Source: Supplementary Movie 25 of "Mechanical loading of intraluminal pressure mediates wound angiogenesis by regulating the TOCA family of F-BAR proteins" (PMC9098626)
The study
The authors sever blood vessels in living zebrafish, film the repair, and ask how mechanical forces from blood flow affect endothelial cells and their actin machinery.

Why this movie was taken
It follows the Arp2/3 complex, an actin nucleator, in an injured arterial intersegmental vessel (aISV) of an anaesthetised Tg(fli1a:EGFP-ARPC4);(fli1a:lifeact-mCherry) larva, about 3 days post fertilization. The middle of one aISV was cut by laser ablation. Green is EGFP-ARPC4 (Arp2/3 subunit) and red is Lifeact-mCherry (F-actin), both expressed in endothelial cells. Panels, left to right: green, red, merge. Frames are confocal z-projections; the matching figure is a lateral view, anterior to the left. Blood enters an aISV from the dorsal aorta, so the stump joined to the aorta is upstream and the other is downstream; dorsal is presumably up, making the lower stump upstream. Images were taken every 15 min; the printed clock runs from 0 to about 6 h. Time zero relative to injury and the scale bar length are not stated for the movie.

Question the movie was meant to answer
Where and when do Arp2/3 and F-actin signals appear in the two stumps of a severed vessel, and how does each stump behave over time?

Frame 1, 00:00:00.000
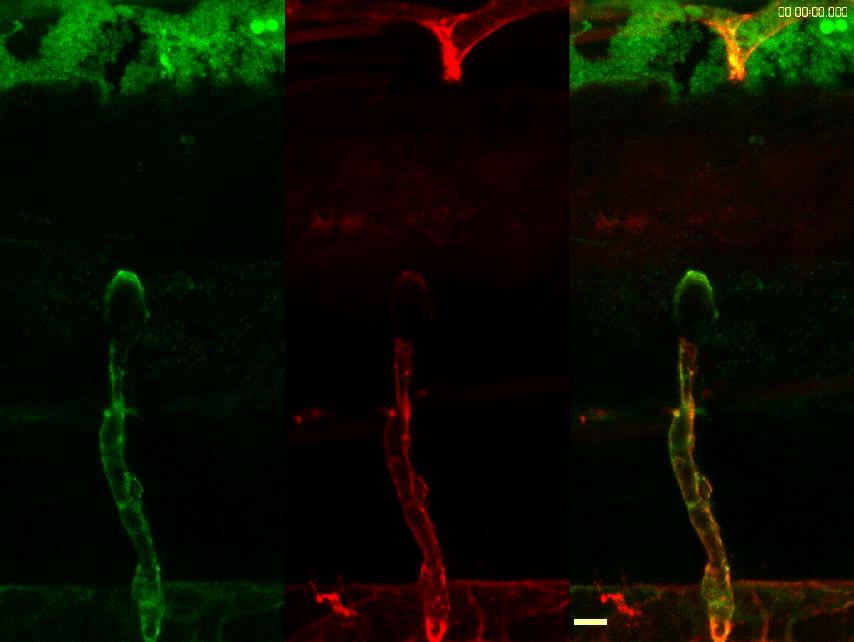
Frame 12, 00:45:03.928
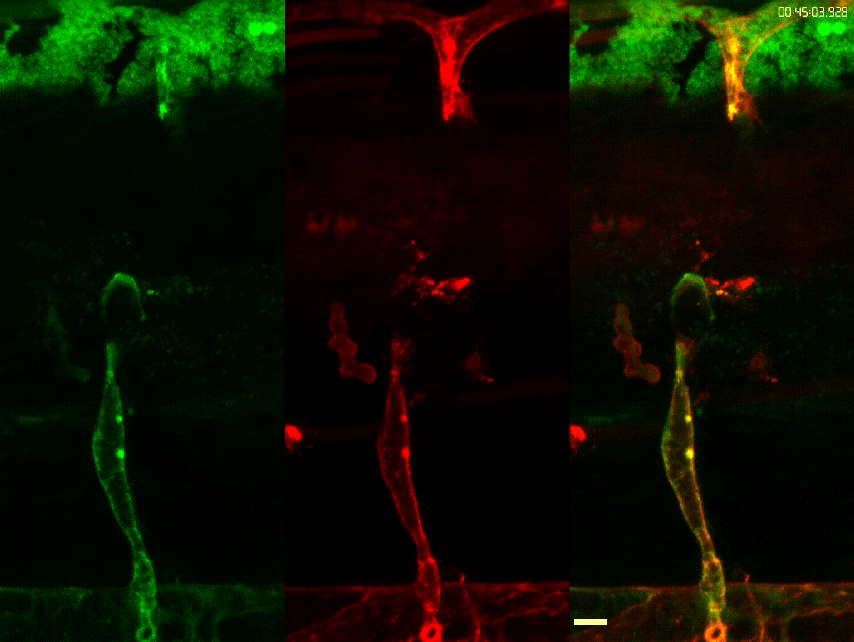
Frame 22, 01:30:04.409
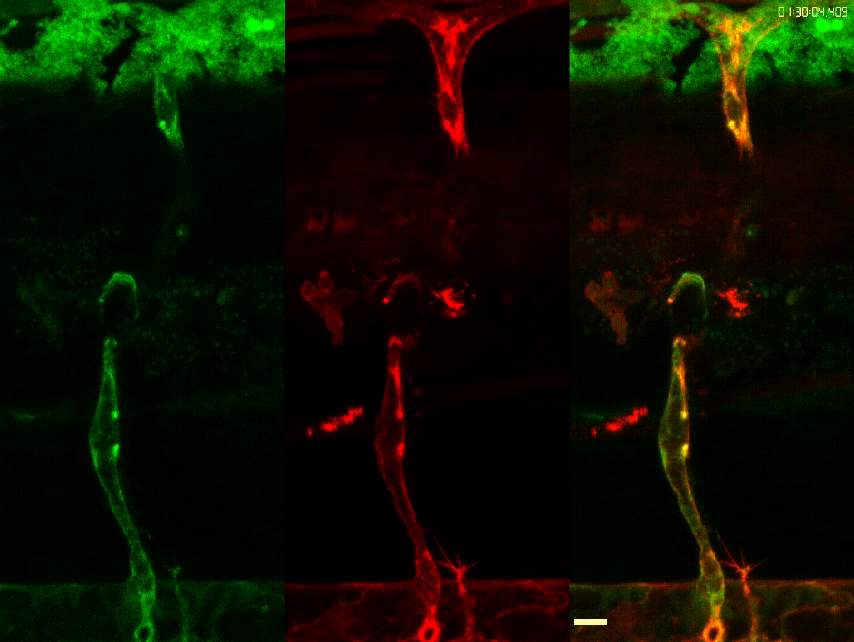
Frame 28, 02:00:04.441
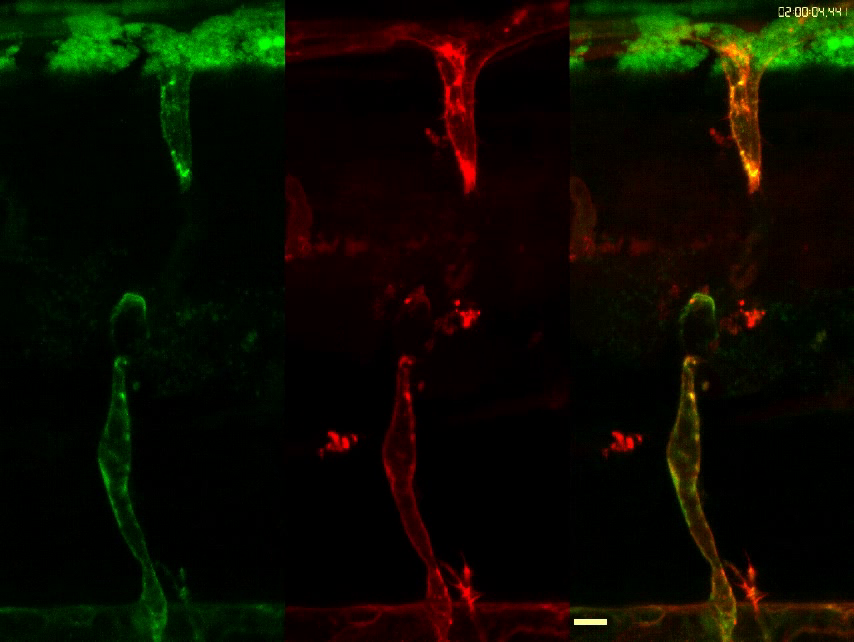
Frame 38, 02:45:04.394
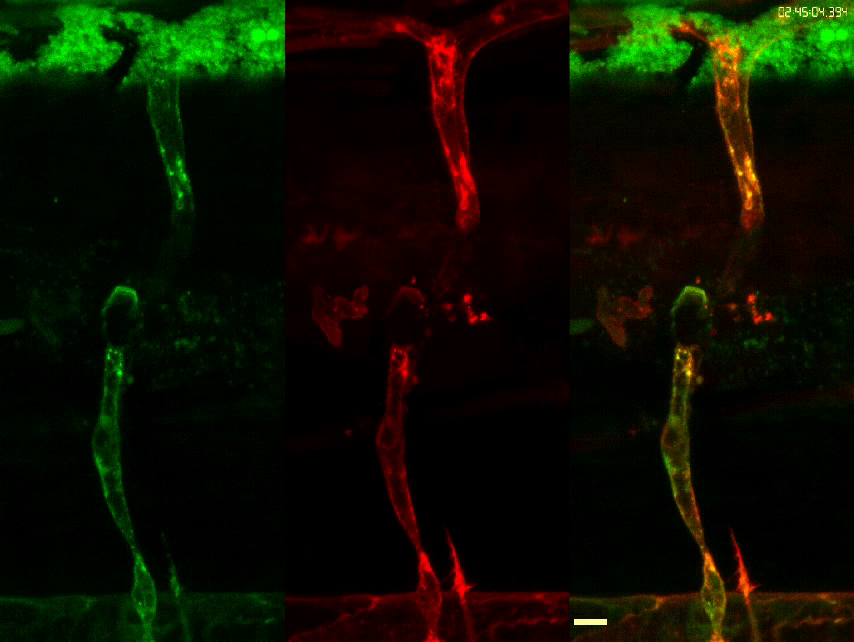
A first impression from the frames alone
A cap rich in ARPC4 but poor in F-actin persists for six hours. Frames: the cap keeps a strong ARPC4 rim, brightest at its apex, with little Lifeact, while the neck below has both. It neither protrudes nor clearly disappears, and probable macrophages cross it without removing it. Inference: it could be a thin-walled balloon, a membrane ghost of an ablated cell retaining EGFP-ARPC4, or a living compartment with Arp2/3 that is not producing F-actin. It separates Arp2/3 enrichment from actin assembly and so cautions against reading ARPC4 as nucleation activity.

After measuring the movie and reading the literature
Glowing cap is probably leftover laser-killed vessel cell
In one zebrafish a hollow green cap sits above a cut vessel for six hours, but it keeps its shape and is bypassed by the regrowing vessel, and one fish carrying a different green-tagged protein shows a similar cap, so it is probably a remnant of the laser-hit cell and not a living site of Arp2/3 activity, although no test of cell death was made.

When a laser cuts a zebrafish blood vessel, part of the cut cell may be left behind. The first reader saw a hollow green cap above the lower, blood-fed stump, rich in the Arp2/3 subunit ARPC4 and poor in actin. No death marker, turnover test or membrane label exists for this fish, so what the cap is must be inferred.

The cap is real: it is present at 25 of 25 distinct time points in this one fish. 'Poor in actin' is only partly right. Raising the red gain shows the same arc faintly in Lifeact. Its red-to-green ratio was 0.30 at first, against about 1.1 in the stump, but the stump lost two-thirds of its red while the cap kept its own, so by the end the two were nearly alike. Some red peaks coincide with bright, probably macrophage-like, cells touching it.

The cap looks inert. Where a fixed tissue landmark could be matched well, at six time points up to four hours, the cap shifted with it. It sends out nothing. A gap separates it from the stump at first, and the downstream sprout later passes beside it to join the living neck.

The most useful comparison is one EGFP-Toca1 fish. A similar cap lasts 9.5 hours there, with a starting ratio of 0.38 against 0.97 in its stump. Four of five other movies show some remnant in the gap: this one, a free-EGFP ring, Golgi-EYFP specks and Lifeact bubbles. Fig. 5h shows a Myr-EGFP outline in one fish. The Methods say ablation usually removed one endothelial cell. A remnant of that cell is the simplest account, about 80% likely.

Several results do not fit neatly. Cap green rose between 1.75 and 2.5 hours, perhaps through focus. Cap and stump green dimmed equally, so dimming says nothing about turnover. In the Toca1 fish the cap's absolute red matched its stump at first, and the new vessel overlaps that cap at the end. The Lifeact bubbles are actin-positive, and one brightened as the sprout arrived. One movie and one figure fish show no clear cap.

The paper shows the cap in Fig. 5f and the Toca1 one in Fig. 9a without comment; the 'Up' boxes of Fig. 5f lie below the cap. Laser-killed zebrafish neurons leave remnants that phagocytes engulf within hours. Only the slow clearance of one tagged remnant would be new. The practical lesson is to exclude such remnants when scoring a stump tip, as those boxes did.

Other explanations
1. Living, pressure-swollen tip of the upstream stump holding Arp2/3 with little F-actin: about 8%. For: dome shape, neck meets its base, non-monotonic green and stable red. Against: gap to the stump at t = 0, no shape dynamics, bypass at anastomosis, a similar cap with EGFP-Toca1; the authors' 'Up' boxes in Fig. 5f lie below the cap.
2. Tagged protein stuck to basement membrane, or laser-induced autofluorescence of coagulated tissue: about 9%. For: inert, green-dominated, weak steady red that does not fade like Lifeact. Against: hollow, vessel-width outline. No unlabelled ablated fish exists to test it.
3. Display or gain artefact hiding equal Lifeact: about 3% as a full account. Raised gain shows cap red but below the early neck; partly right, since the difference nearly vanishes late.
4. A lodged macrophage or other cell: small. The cap does not move apart from the tissue up to 4 h.

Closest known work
PMC9098626 (opened, source): displays the cap without comment and states loss of usually one EC by laser.
PMC4553390 (opened by search passages), the nearest other paper: laser-ablated zebrafish spinal neurons leave fluorescent remnants engulfed by microglia, starting within 20 to 30 min and taking about 251 min on average (n = 4). Same: fluorescent remnant attended by phagocytes. Differs: neurons, prompt clearance, no actin regulators.
PMC6028026 (opened by search passages): laser-injured zebrafish ISVs with macrophages at repairing tips, later holding phagocytosed vessel material. No persistent cap or Arp2/3 in the passages read.
PMC5493593 (opened by search passages): macrophages at ruptured vessels; no such remnant in passages read.
Left as new: only that one ARPC4-tagged remnant lasts at least 6 h. Searches in checks showed no title or opening on this.

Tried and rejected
Crosstalk from the green skin patch: red did not scale with green (slopes about -0.04 to 0.07), so no correction. Dimming as a turnover test: cap and stump dim alike and cap green is non-monotonic, so it does not discriminate. Landmark tracking failed after 4 h and was poor at 2 and 3.5 h. Late cap widths are unreliable where the new vessel overlaps. Late Toca1 cap ratios (0.99 to 1.84) are contaminated by the incoming sprout and were not used. First measurement script failed.

